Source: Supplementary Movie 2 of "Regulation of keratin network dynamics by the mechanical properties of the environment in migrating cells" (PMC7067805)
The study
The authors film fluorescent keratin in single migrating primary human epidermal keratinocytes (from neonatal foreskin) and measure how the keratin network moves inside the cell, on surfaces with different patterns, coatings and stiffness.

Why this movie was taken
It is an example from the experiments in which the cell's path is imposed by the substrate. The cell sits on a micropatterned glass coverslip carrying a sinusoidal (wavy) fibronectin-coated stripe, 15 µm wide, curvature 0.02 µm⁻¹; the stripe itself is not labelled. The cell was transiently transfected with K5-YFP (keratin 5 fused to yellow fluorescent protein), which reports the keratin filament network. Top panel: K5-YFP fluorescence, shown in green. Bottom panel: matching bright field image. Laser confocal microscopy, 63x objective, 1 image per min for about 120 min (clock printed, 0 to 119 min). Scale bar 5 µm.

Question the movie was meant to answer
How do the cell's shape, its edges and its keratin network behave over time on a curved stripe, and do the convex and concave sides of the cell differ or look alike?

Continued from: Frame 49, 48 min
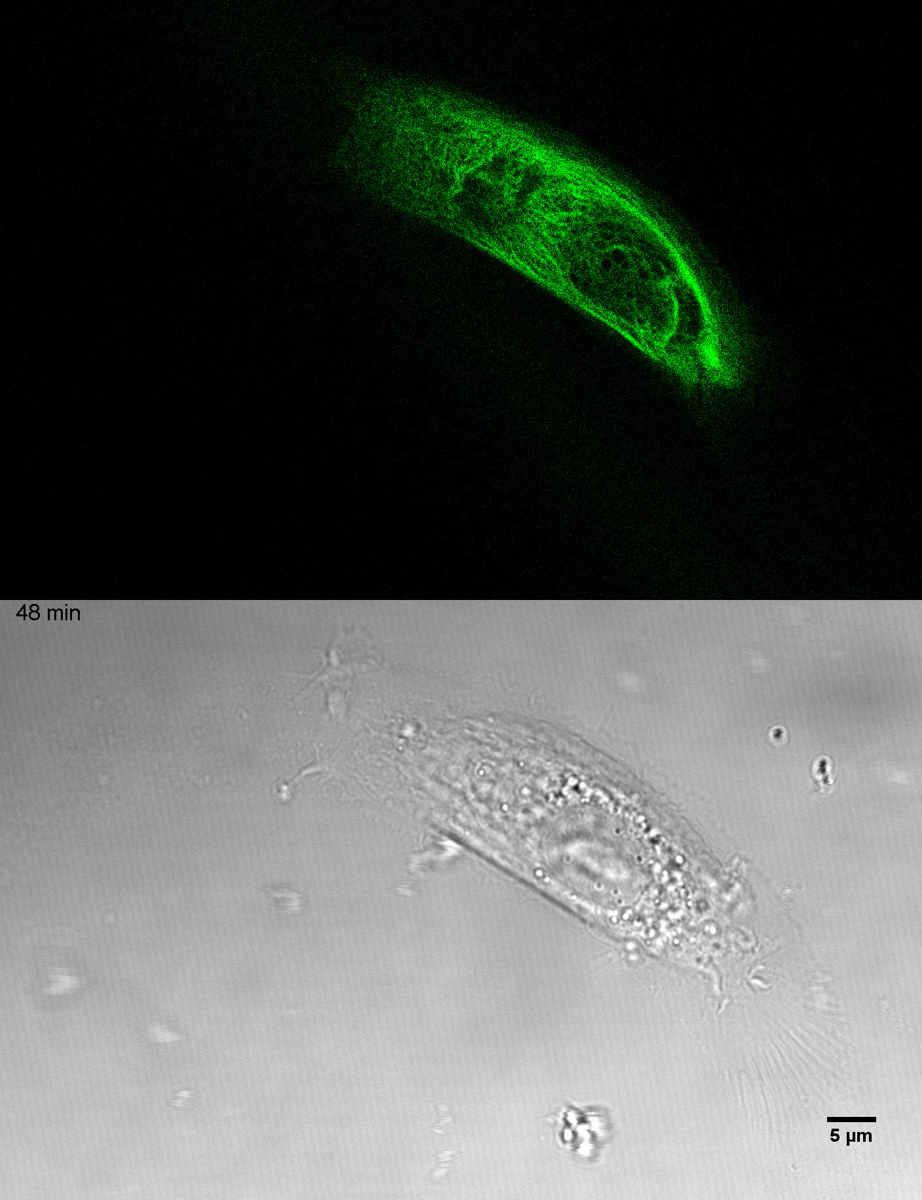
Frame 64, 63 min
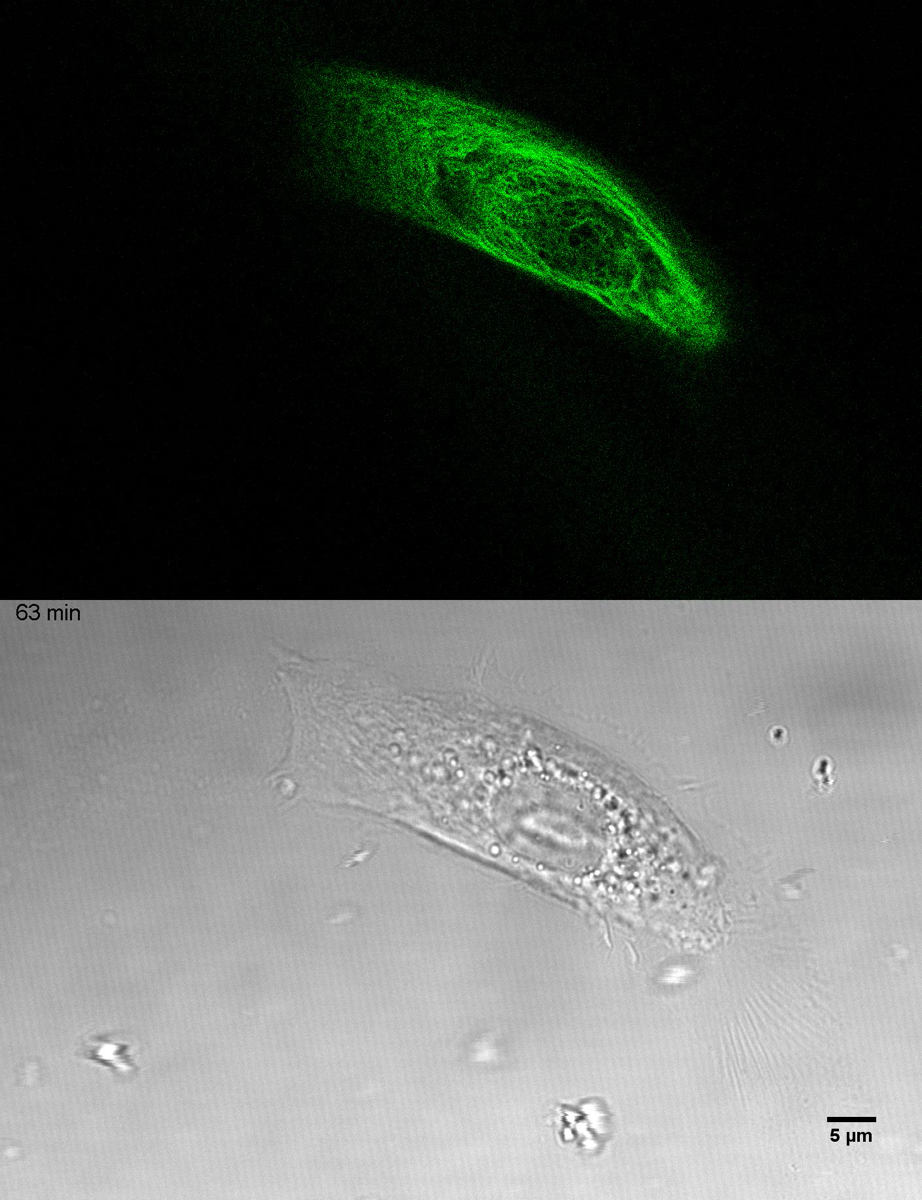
The keratinocyte keeps moving along the stripe while loosening and reworking its rear keratin. The nucleus advances about 5–6 µm in 15 min, while the keratin front and tail move nearer 4 µm, so the nucleus again pulls slightly away from the rear. The clean arc behind it shortens to a hook and then becomes hard to separate from mesh that now occupies the formerly dark pocket between nucleus and tail. The tail knot spreads into a blunt cap, and the bold convex bundle splays into parallel strands. Filaments are probably redistributing as rear traction eases, though a focus shift could contribute.

The nucleus has also closed most of its distance to the gap in the front mesh, strengthening the idea that it moves relative to the surrounding network.

At the front, ruffling gives way to an inward-curving edge between two corners. The convex corner has gained about 5 µm; the concave corner sits near its earlier process tip, with membrane filled in behind it, perhaps using an adhesion there. Keratin still trails the membrane. The bold concave edge travels forward with the cell, so the flanks still differ.

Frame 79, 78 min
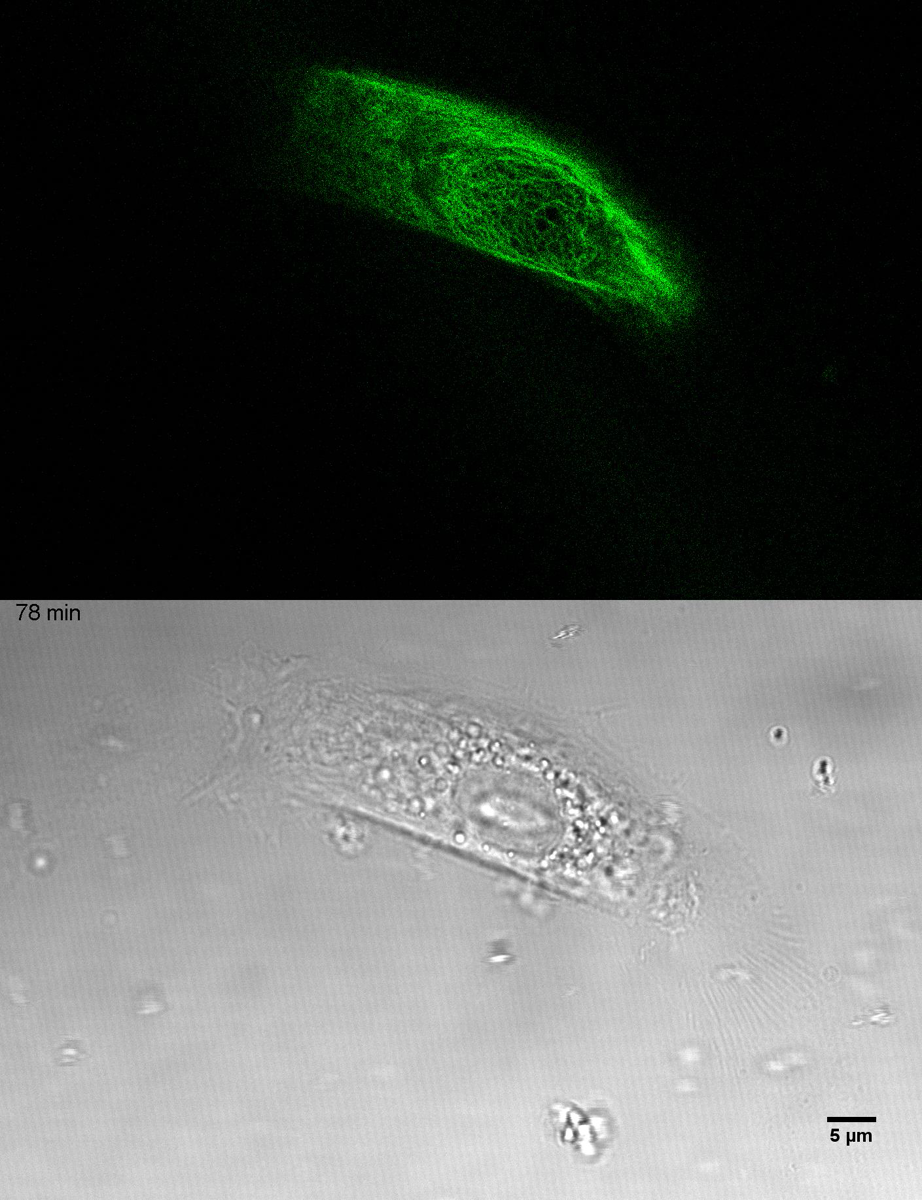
The keratinocyte keeps drawing its body forward while its leading keratin lags. The nucleus and keratin tail advance 4–5 µm in 15 min, so they keep nearly the same spacing, but the front limit of K5-YFP gains only about 2 µm. The network is therefore shortening from behind, perhaps because front filaments stay anchored near adhesions.

The membrane does not wait: the inward-curved edge breaks into ruffles, then a thin veil with fine spikes reaches roughly 6–10 µm ahead, farthest at the concave corner. Keratin is again left behind, consistent with actin-driven protrusion.

The gap ahead of the nucleus travels only about 3 µm and narrows, so the nucleus goes on closing on the mesh in front of it. The small pair of holes in the cage persists and moves nearly as far as the nucleus, showing that the cage travels largely intact, while the hook behind it disappears into the mesh. The tail tapers, then frays.

The bold, smooth concave line lengthens; the convex flank stays bowed and soft-edged, but its keratin is now clearly the brighter of the two.

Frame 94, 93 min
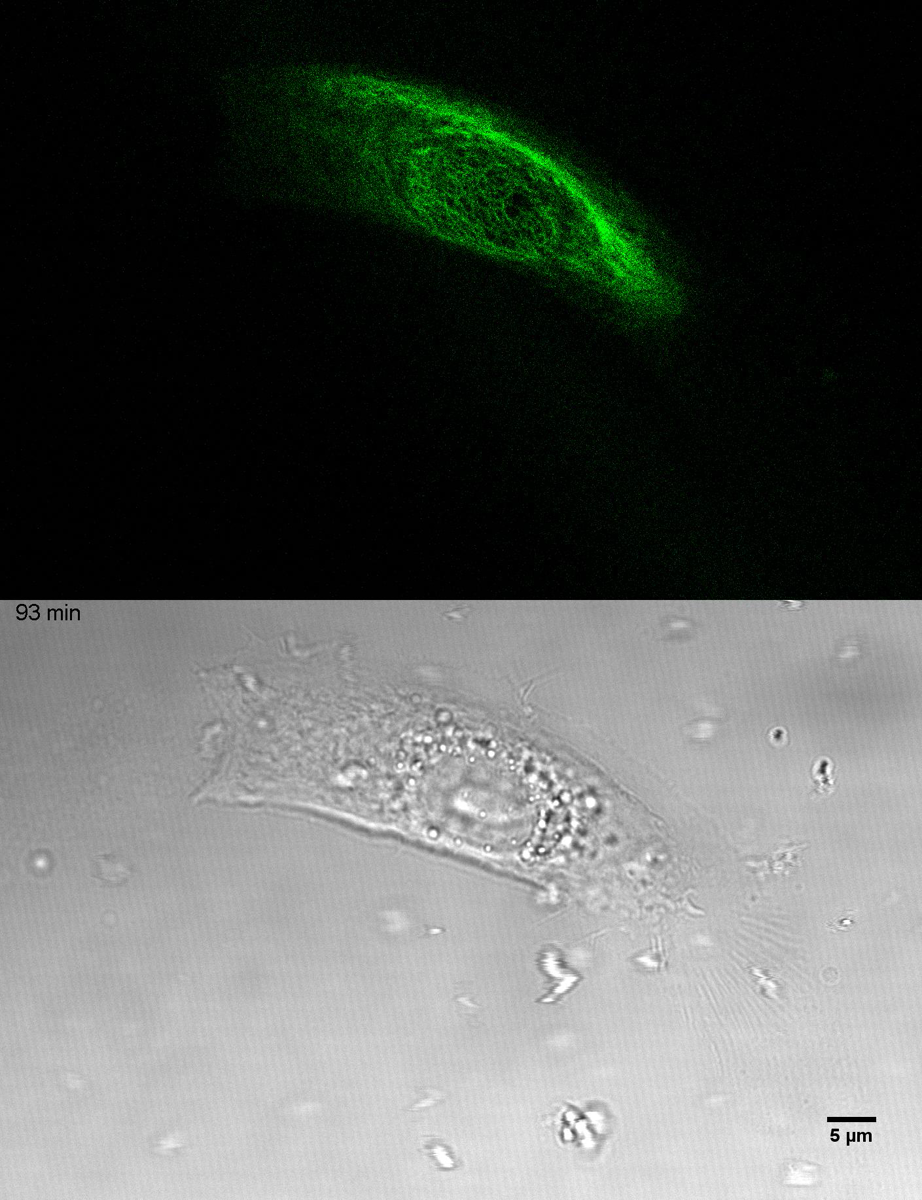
The keratinocyte now stretches its keratin at the rear while its front stops gaining ground. The membrane settles from a spiky veil into an inward-curving edge; the concave corner stays pinned, probably by adhesion, and ruffles return toward the convex corner. Faint K5-YFP extends roughly 4–5 µm into this area, but the dense mesh behind it advances less than 2 µm. The haze is too diffuse to distinguish new filaments from soluble keratin carried in as the lamella thickens.

The nucleus and the persistent cage holes advance about 4 µm, while the keratin tail gains only about 1 µm. The network therefore lengthens, mainly behind the nucleus, reversing the earlier shortening. The rear is again lagging, probably held by residual adhesions.

The flanks also diverge in keratin: a bold bundle arcs along the convex side of the nucleus and keeps its brightness, while the concave bundle fades to about half as bright, although focus could contribute. The concave edge itself remains smooth and now runs continuously to the pinned corner, so a taut border need not carry the strongest keratin, as I had implied.

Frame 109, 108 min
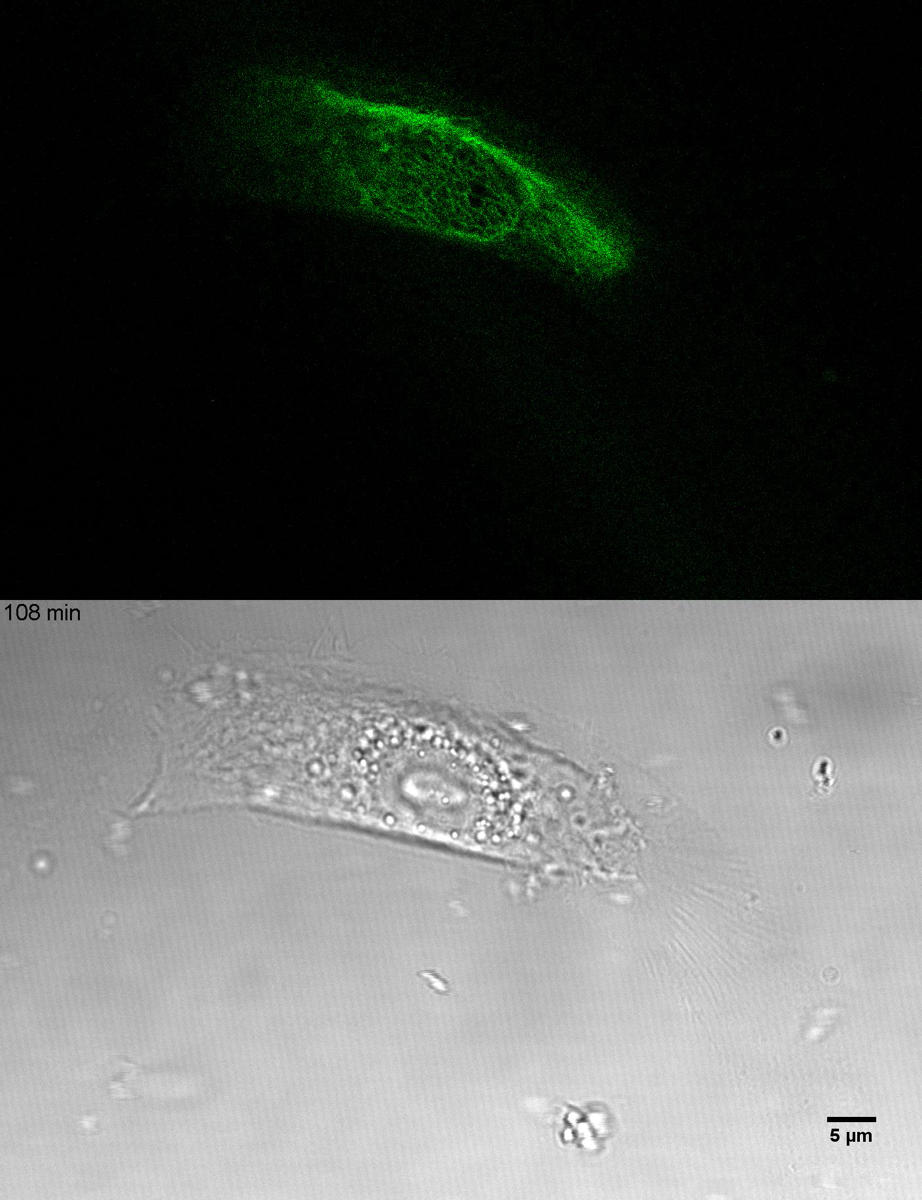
The keratinocyte now releases the rear that was lagging. The outer tip of its keratin tail stays nearly still for about 5 min while denser keratin inside it creeps about 2 µm forward; then, between about 98 and 101 min, the whole tail slips roughly 3 µm before slowing again, for a total of about 7 µm. Such a stick-and-slip pattern suggests that residual adhesions gave way under actomyosin tension. Fine fibres on the vacated stripe fit membrane tethers left behind. The tail tip frays, then condenses into a blunt cap.

The nucleus and cage holes advance only about 4–5 µm, so the network shortens from behind again. A K5-YFP arc reappears behind the nucleus while the cage stays intact, making lasting disassembly of the earlier hook less likely than rearrangement or focus.

The front ruffles, then the concave corner throws out a long process that partly retracts, netting about 6 µm. Keratin remains only a faint haze there.

The convex flank now also shows a sharper, straighter border beside the rear, so my contrast between a taut concave edge and a soft convex one was too fixed.

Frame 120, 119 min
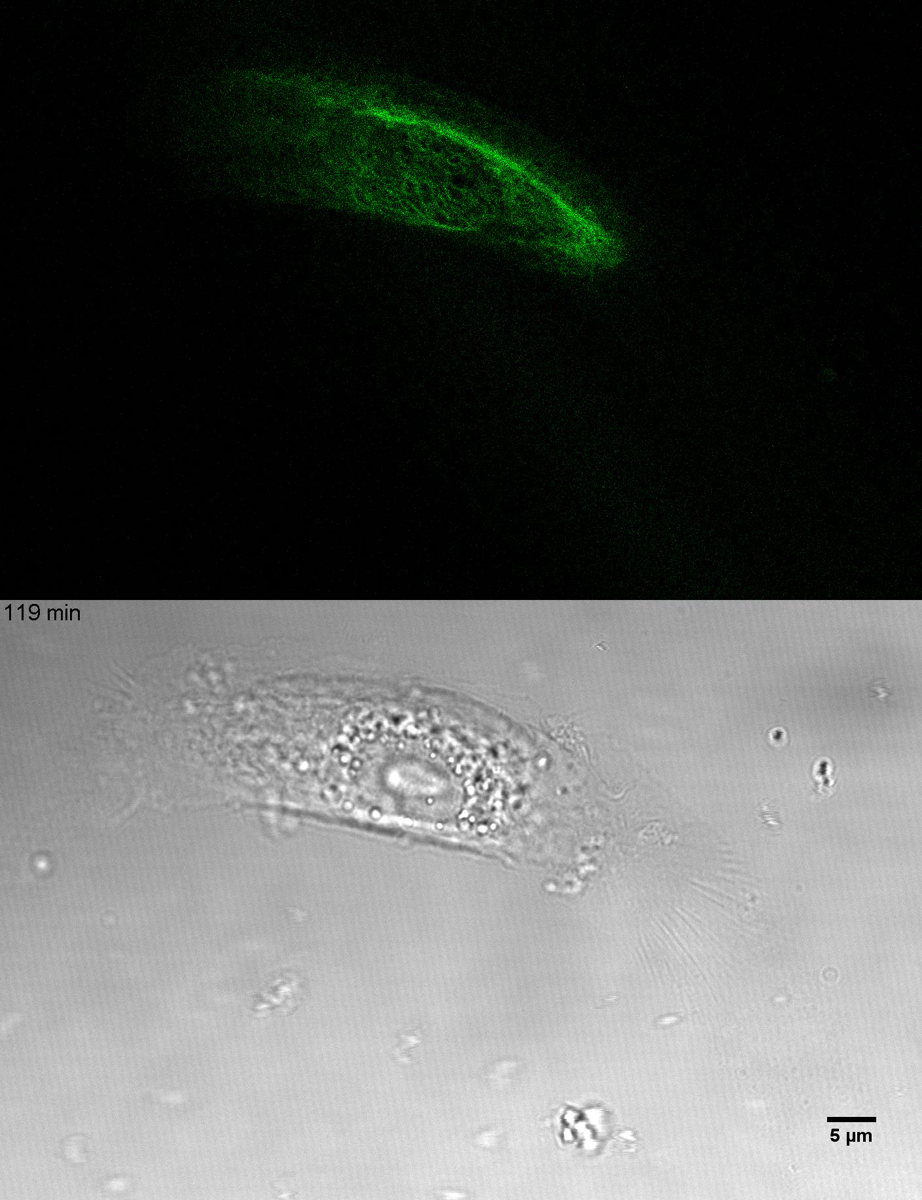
The keratinocyte ends the movie back in the stretch phase of its cycle: the front spreads and the nucleus moves on while the rear holds. Over 11 min the nucleus and cage holes advance about 2 µm, but the keratin tail gains less than 1 µm, so the last slip was followed by another stall, probably at renewed or remaining rear adhesions.

As the gap widens, a dark crescent briefly opens behind the nucleus, then the tail's mesh draws into strands and finally the bold K5-YFP bundle of the convex flank runs as one arc into the tail. Existing filaments aligning under tension would explain this better than new assembly, and a fainter strand continues forward toward the convex corner.

At the front, the concave process is lost and the inward-curved edge gives way, through ruffles, to a spiky veil about 5 µm farther on, with keratin still behind.

The concave edge stays smooth, yet the convex flank now has a clean, bowed border and a bundle about twice as bright as the concave one. The keratin imbalance therefore persists in the direction it has taken since mid-movie, even though the overall signal is dimming.

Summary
Keratinocyte migration couples actin-driven protrusion at the front with contraction and adhesion release at the rear. Keratin 5 forms a slower, load-bearing network around the nucleus. Those force-generating parts are inferred here, because only keratin is labelled.

This cell carried its nucleus about 30 µm along the curve in 119 min, turning its long axis with the stripe. Until about 14 min it mostly worked its edges, with the nucleus moving only about 1 µm; from then to about 28 min the tail drew up toward the nucleus, closing about 4 µm of the distance between them. The nucleus and its cage then advanced at roughly 3–5 µm per 15 min for the rest of the movie.

The front alternated between spiky veils, ruffles and an inward-curved edge, with the K5-YFP network always behind the membrane. The rear moved less evenly: it stalled from about 82 to 93 min, crept, slipped about 3 µm between 98 and 101 min, then stalled again by 119 min. The network therefore shortened and lengthened repeatedly, while the cage remained recognisable. Retraction fibres marked the vacated stripe.

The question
The movie answers this partly. The cell kept its bowed shape and polarity, and its flanks differed. The concave edge stayed smooth and nearly straight (0, 33, 78 and 119 min), while the convex flank was bowed, usually with a softer, keratin-poor margin and fine fibres outside. The border difference was not fixed: the convex border sharpened by 108–119 min. Both flanks carried keratin bundles of nearly equal brightness at first, the convex one 5–15% brighter; by 93–119 min the concave bundle had faded until the convex one was about twice as bright. Front corners took turns leading. The network travelled with the cell, lagging the membrane. A cell on a straight stripe in the same study has two flanks that look alike, both bowed outward with sharp borders and spikes, so the bend is a plausible source of the asymmetry. But one cell on one bend, with possible focus changes and a dimmer late signal, cannot prove it.

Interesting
First, the concave edge is almost straight: it indents by only about 1 µm over 30 µm, where a 0.02 µm⁻¹ stripe should indent it by about 2.5 µm, whereas the convex edge follows roughly the expected curvature. It may be a contractile actin cable bridging non-adhesive glass, as actomyosin arcs do in other cells on patterned substrates (PMC8391736). I am moderately sure of the shape, less of the cause. Test it by labelling fibronectin, actin and myosin, then cutting the edge by laser.

Second, a pair of small holes in the nuclear cage stays recognisable from about 26 min to the end. It lagged the nucleus by a few micrometres until about 48 min, then kept within about 1–2 µm of it over the next 14 µm. The cage therefore seems to be a long-lived structure that can slip over the nucleus yet is carried with it, even as surrounding keratin rearranges. I am fairly sure that it persists, less of the slip, and cannot say that its subunits do. Photoconverting a patch of keratin would separate transport from turnover.

Third, the keratin balance tips toward the convex flank after about 70 min, and as the rear stalls after its slip that bundle runs into the tail as one arc by 119 min. Tension may align keratin there. I have low to moderate confidence, since focus could contribute. Confocal stacks with traction-force imaging and acute myosin inhibition would test it.

